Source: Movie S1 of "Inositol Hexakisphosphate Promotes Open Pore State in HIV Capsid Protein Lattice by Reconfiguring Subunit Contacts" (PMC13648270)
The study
The authors assemble purified recombinant HIV-1 capsid protein (CA, strain BH10, made in E. coli) into a flat, one-molecule-thick hexagonal lattice on mica. They study the pore at the centre of each CA hexamer under different pH and IP6 conditions, using high-speed atomic force microscopy (HS-AFM), simulations and mechanical tests.

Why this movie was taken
It is part of the basic description of the lattice at pH 8; the paper presents it before the IP6 experiments, so apparently without IP6. No cells and no fluorescent markers: it is a single-panel topographic image in liquid, where colour reports height (by usual AFM convention, brighter is higher). Neighbouring hexamers are about 9.5 nm apart, centre to centre. A clock in seconds is printed, from 0.00 to 24.32 s; the paper gives 0.9–1.3 s per frame. The scale bar length is not stated for the movie (10 nm in the related still figure). The yellow box in the first frame is not explained; it may mark a hexamer followed in another movie.

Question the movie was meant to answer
How do individual CA hexamers, including their central region, look over time, and does their shape or height change?

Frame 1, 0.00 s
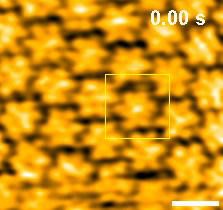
The sample is a one-molecule-thick sheet of HIV-1 capsid protein (CA), the protein that forms the shell around the viral genome. From other work, each hexamer is a ring of six CA N-terminal domains around a central pore, while the C-terminal domains pair up to link neighbouring rings. In the virus, added pentamers close this lattice into a cone; here mica keeps it flat. Positively charged residues, chiefly Arg18, line the pore and would repel one another without a counter-charge such as IP6. β-hairpins near the pore mouth can also shift in crystal structures. The movie asks how far single hexamers, and their centres, move at pH 8, apparently without IP6.

The lattice is already assembled: hexamers stand as star-like, often six-lobed bodies in regular packing, with lower ground between them. Their tops differ, however. The boxed hexamer is highest at its centre, whereas neighbours peak off-centre or along a ridge, and no consistent central depression marks the pore. Subunits may be sitting at different heights or moving during the scan, but tip contact and noise could also produce this unevenness. Hexamers at the lower edge are smeared, so their structure cannot be judged. One frame cannot distinguish fixed differences from fluctuations.

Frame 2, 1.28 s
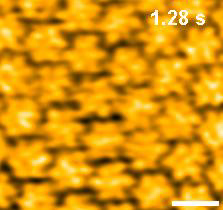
The lattice holds its architecture while the surface of individual hexamers changes. Over 1.28 s the hexamers keep their places and neighbours, with no visible loss or gain, as expected if the C-terminal contacts between rings hold. Their tops are less constant: the hexamer boxed at the start has lost its single tall peak and now carries two lower points, one just off its centre and one toward one side. Its neighbour up and to the right, nearly even before, now shows separate peaks. Some differences persist, since a hexamer near the left edge and several along the right edge stay high.

The N-terminal domains may shift on their flexible linkers to the C-terminal domains, but relief is weaker across the field in this scan, and rings in the middle rows are streaked and merge. Poorer tip tracking could therefore account for part of the lost central height, and faster motions would be blurred within a scan. The hexamers smeared along the lower edge are now resolved as lobed bodies, so that smear was probably a scanning effect, not disorder. No consistent pore depression appears, and the frames do not establish which face of the sheet is up.

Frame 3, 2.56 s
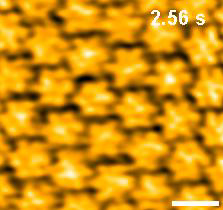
The hexamers keep their places and neighbours, but the high points on top of them redistribute again, and most rings gain height near the middle. The hexamer up and to the right of the one boxed at the start, which carried separate peaks, now has a single tall central one; the boxed hexamer's two points become a short ridge from its centre toward one lobe. In these rings height does not stay with particular subunits from scan to scan.

The N-terminal domains or their β-hairpins may be leaning inward over the pore, if the N-terminal face is up, but a tip too blunt to enter that narrow opening would also miss the depression. Six-lobed outlines and the low ground between rings sharpen across most of the field together, which suggests better tip tracking rather than a lattice-wide rearrangement, and some of the shared central gain could come from the same cause. The changes that differ between neighbours are better candidates for molecular motion, though still unproven.

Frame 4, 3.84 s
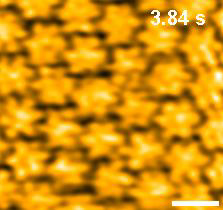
The hexamers stay locked in their lattice sites while the central high points change differently from ring to ring. The hexamer with the tall central peak at 2.56 s has lost it and now shows several lower points around its rim; the hexamer boxed at the start has flattened to an almost even top. Their neighbour below and to the right does the opposite, gathering its height into one compact central peak within six clear lobes. Losses and gains in the same scan are hard to explain by a uniformly changing tip. However, the gap between the two flattened rings is itself blurred, so locally poor tracking may explain part of their loss.

Central height is therefore not a settled state in every ring. If N-terminal domains or β-hairpins lean over the pore, they probably do so only transiently. Some differences carry over from the earlier scans: one hexamer keeps its off-centre high point, another near the left edge stays high in the middle, and high points remain along the right edge. A few tops are now flatter, but none shows a convincing open pore.

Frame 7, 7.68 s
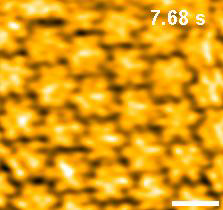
Central height proves reversible: CA hexamers lose and regain it over successive scans while keeping their places in the lattice. The hexamer boxed at the start stays nearly flat at first, then regains a high point and ends with a short central ridge. Its neighbour below and to the right goes the other way, its compact central peak giving way to an off-centre ridge and then a fairly even six-lobed top. The left-edge hexamer's central peak and an off-centre point below and left of the boxed ring weaken around 5–6 s and then return, so some rings may favour one arrangement of N-terminal domains without being locked in it.

Not all of this is independent. Between 6.40 and 7.68 s the middle rises in nearly every ring that can be followed, and tops gain height across the field together. A shared cause, such as a change at the tip or in tracking, is more likely for that step than a simultaneous switch of the whole sheet. The right edge stays fairly tall.

Several high points are elongated in the same direction, probably along the scan lines, so brief domain movements and tip contact both remain possible. No pore opening is resolved.

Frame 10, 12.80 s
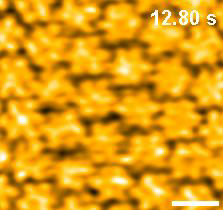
CA hexamers keep switching between peaked and flatter tops without leaving their lattice sites, and some regain a central peak they held before. The left-edge hexamer's central peak weakens by 8.96 s, breaks into several high points by 11.52 s, then re-forms near the middle by 12.80 s. The hexamer boxed at the start regains a compact peak at 11.52 s and is nearly flat one scan later. The neighbour directly above it does the reverse, going from scattered points to one tall central peak.

Such opposite changes fit N-terminal domains, or their β-hairpins, moving largely independently in each ring while C-terminal contacts hold the sheet. Tip contact could still contribute: ridges and gaps stretch along the probable scan lines, and the softened relief at 8.96 s is probably poorer tracking. The right edge loses much of its height by 12.80 s, so fixed support or tilt is an unlikely reason for its earlier height.

One ring at lower right, tall in the middle at 8.96 s, has high rim points around a lower centre at 11.52 and 12.80 s. This is the clearest central dip so far, but it is much shallower than the gaps between rings, so an open pore cannot be inferred.

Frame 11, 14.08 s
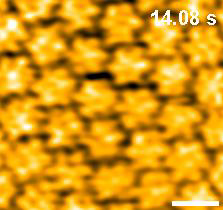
The CA hexamers redistribute their height again without leaving their lattice sites. The neighbour directly above the hexamer boxed at the start loses its tall central peak, which becomes an off-centre ridge. The neighbour up and to the right gains a broad central high point, while the boxed hexamer stays fairly even. Near the left edge, one ring gathers scattered points into a central peak; the ring below it stays high in the middle, with its peak now divided.

Such mixed outcomes within one scan again favour local, largely independent shifts of N-terminal domains or β-hairpins, with tip contact still possible.

Star-shaped outlines and the low ground between rings sharpen across much of the field at once, so the poorly separated rings at 12.80 s were probably poor tracking, not loosened contacts; some height changes in this pair could share that cause. Rings near the lower edge are streaked in this scan. A few tops carry high points around a slightly lower middle, but it is too shallow and inconsistent to call a pore.

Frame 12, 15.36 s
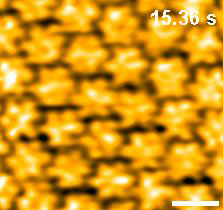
The CA lattice holds, and this scan shows both change and persistence: some hexamers redistribute their height while others keep the same arrangement. The ring up and to the right of the one boxed at the start loses its broad central high point, which gives way to one near its rim. The ring below and to the right of the boxed one, fairly even before, now has two rim peaks and a weaker rise near the middle. A ring near the lower edge gains a bright, off-centre peak.

The boxed hexamer stays fairly even, its upper-left neighbour keeps an off-centre ridge, and a ring at lower right repeats its rim ridge and inner point. Such repeats are unlikely from random noise alone, so N-terminal domains or β-hairpins probably dwell in some arrangements for at least a scan, though a consistent tip artefact could contribute.

Several inter-ring gaps deepen along the probable scan direction without rings separating, so tip tracking is likelier than loosened C-terminal contacts. No pore is resolved.

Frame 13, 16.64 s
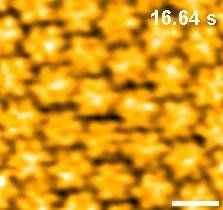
Several arrangements that repeated at 15.36 s now break up: CA hexamers shift height within their rings while the lattice stays intact. The hexamer boxed at the start, fairly even for three scans, gains two high points toward one edge, standing wider apart and farther from the centre than its pair at 1.28 s, so this is not clearly the same arrangement. Its neighbour below and to the right does the reverse, trading two rim peaks for a broad ridge reaching the middle. The upper-left neighbour's off-centre ridge becomes a central peak, and the lower-right ring loses its rim ridge but keeps its inner point. The bright peak near the lower edge lasted only one scan.

If these are real states of the N-terminal domains or β-hairpins, they probably last only a scan or a few, and part of a ring can change while another part stays put.

One ring below the boxed hexamer looks streaked and merges with its neighbour, probably from poor tracking, so its lost peak is weak evidence. No pore is resolved.

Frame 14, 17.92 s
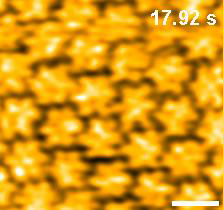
CA hexamers keep reshuffling height within their rings, and the sheet again stays intact. The hexamer boxed at the start trades its two edge points for a short slanting ridge through its middle, while its upper-left neighbour does the reverse, losing its central peak and gaining a sharp rim point. Farther up and left, a fairly even ring now carries three separate high points around a slightly lower middle, too shallow to call a pore. The ring two places to the left of the boxed one loses its central ridge, and a faint low area now lies just off its centre. The lower-right ring finally loses its inner point and peaks nearer the rim.

Not everything changes: a ring at upper left keeps a near-central peak, now elongated, and the boxed ring's lower-right neighbour keeps a weaker ridge. This mixture fits N-terminal domains or β-hairpins shifting separately in each ring, though tip contact remains possible.

The ring streaked at 16.64 s is lobed and distinct again, supporting poor tracking there. Rings near the top edge now smear together along the probable scan lines, so their changes cannot be judged.

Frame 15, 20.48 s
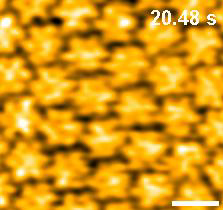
The CA hexamers keep their sites while the high points move within individual rings, and over this interval, 2.56 s by the printed clock, the changes run in both directions. The hexamer boxed at the start loses its slanting ridge and is left with a broad, low rise. Its upper-left neighbour loses its sharp rim point and is now highest on the opposite side, so height has shifted across one ring. The ring that carried three separate points now has an elongated ridge across its middle. A left-edge ring gathers scattered points into a tall central peak.

Some features repeat: a ring at lower left keeps its rim point, one at lower right keeps its raised rim, and the ring two places to the left of the boxed one still has a faint low area just off its centre, now between ridges. N-terminal domains or β-hairpins probably shift in some rings while dwelling in others, though ridges along the probable scan lines keep tip contact possible.

Rings near the top edge are distinct again, so their smearing at 17.92 s was probably poor tracking, not disorder. The low area is too faint to call a pore.

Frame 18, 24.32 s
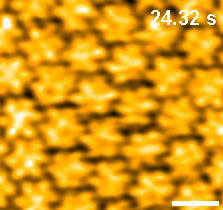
CA hexamers keep switching height states to the end, and no ring visibly leaves its lattice site in 24 s. The hexamer boxed at the start first evens out, then ends with an off-centre ridge. Its lower-right neighbour does the reverse, briefly peaking before turning nearly even. The ring below and left of the boxed one flattens, shows a tall peak for one scan and subsides.

Slower changes also occur. The lower-left ring's rim point gives way to a near-central peak held for the last two scans, and the left-edge ring stays tall while its central peak spreads into a slanting ridge. The ring two places to the left of the boxed one keeps its low spot in all three scans: high points arch around it at 21.76 s, it weakens at 23.04 s, and it is distinct again at 24.32 s. It lies about 1 nm from the ring's centre and is at most about a third as deep in display contrast as the gaps between rings. A lowered or missing-looking N-terminal domain beside the pore is as plausible as a partly open pore.

The sheet thus behaves like a stable scaffold carrying mobile tops, probably N-terminal domains or β-hairpins shifting within rings held by C-terminal contacts. Tip contact is not excluded, and motions faster than a scan are unresolved. Without an IP6 comparison, these fluctuations cannot be attributed to its absence.

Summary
CA builds this sheet by joining subunits into hexamers, which, from other work, have a ring of N-terminal domains around a pore, with paired C-terminal domains linking neighbouring rings. Throughout the 24.32 s no hexamer leaves its site; ring positions vary by well under 1 nm against the 9.5 nm spacing. Those contacts probably hold while ring tops change from scan to scan. The hexamer boxed at 0.00 s starts with a central peak, is nearly even at 3.84 s, carries two points near one edge at 16.64 s and ends with an off-centre ridge. Its lower-right neighbour peaks centrally at 3.84 s and ends nearly even. The left-edge ring loses and regains its central peak between 7.68 and 12.80 s, then is tall again at the end.

N-terminal domains or β-hairpins probably move on a stable scaffold, but this assumes that the N-terminal face is up, which the movie does not establish. Smeared rows recover, so they reflect poor tracking rather than disorder.

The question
The movie answers this partly. Individual hexamers are recognisable star-like, often six-lobed bodies whose positions hold while their apparent height distribution fluctuates; a ring's pattern carries over only weakly, for a few scans. The centre is usually the high part: in 17 rings followed after the first scan, it stands above the surrounding ring about 83% of the time. Two rings show shallow low spots, one at lower right at 11.52–12.80 s, and one two places left of the boxed ring from 17.92 s to the end, about 1 nm off centre. Neither is convincingly an open pore. Opposite changes within one scan, as between 2.56 and 3.84 s, argue against a uniform tip change, but nearly all centres rise together at 7.68 s, which suggests that some changes are shared and instrumental. Tip contact, noise and motion within a scan prevent attributing every change to the protein. The movie gives no height values and no comparison with IP6.

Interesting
First, high centres at pH 8 would fit closed β-hairpins. In crystal structures the open form has an extra His12–Asp51 salt bridge, and His12 protonation is thought to set the choice [PMC10497533]; at pH 8 His12 should be mostly unprotonated, favouring the closed form. The central height is clear, but its cause is uncertain: a blunt tip would also miss a pore only 0.5–1.1 nm wide in those structures. Tests include pH steps, hairpin or Arg18 mutants, sharper tips and labelling the N-terminal face with cyclophilin A.

Second, rings may have preferences rather than clear discrete states. The left-edge ring re-forms its central peak, one ring keeps its off-centre low spot for five scans, and each ring resembles itself slightly more than it resembles others even at long intervals. The boxed ring's two-point patterns at 1.28 and 16.64 s, however, are not alike beyond chance. Faster scans of single rings, at several forces and scan angles, could measure dwell times.

Third, coupling between rings looks weak. Neighbouring centres change in opposite directions about half the time, as chance predicts, and their heights rise and fall together only slightly (correlation about 0.12, against 0.03 for distant rings). Shared tracking could produce this. Rotated scans and crosslinked or C-terminal interface mutants would test whether any of it passes through the lattice.

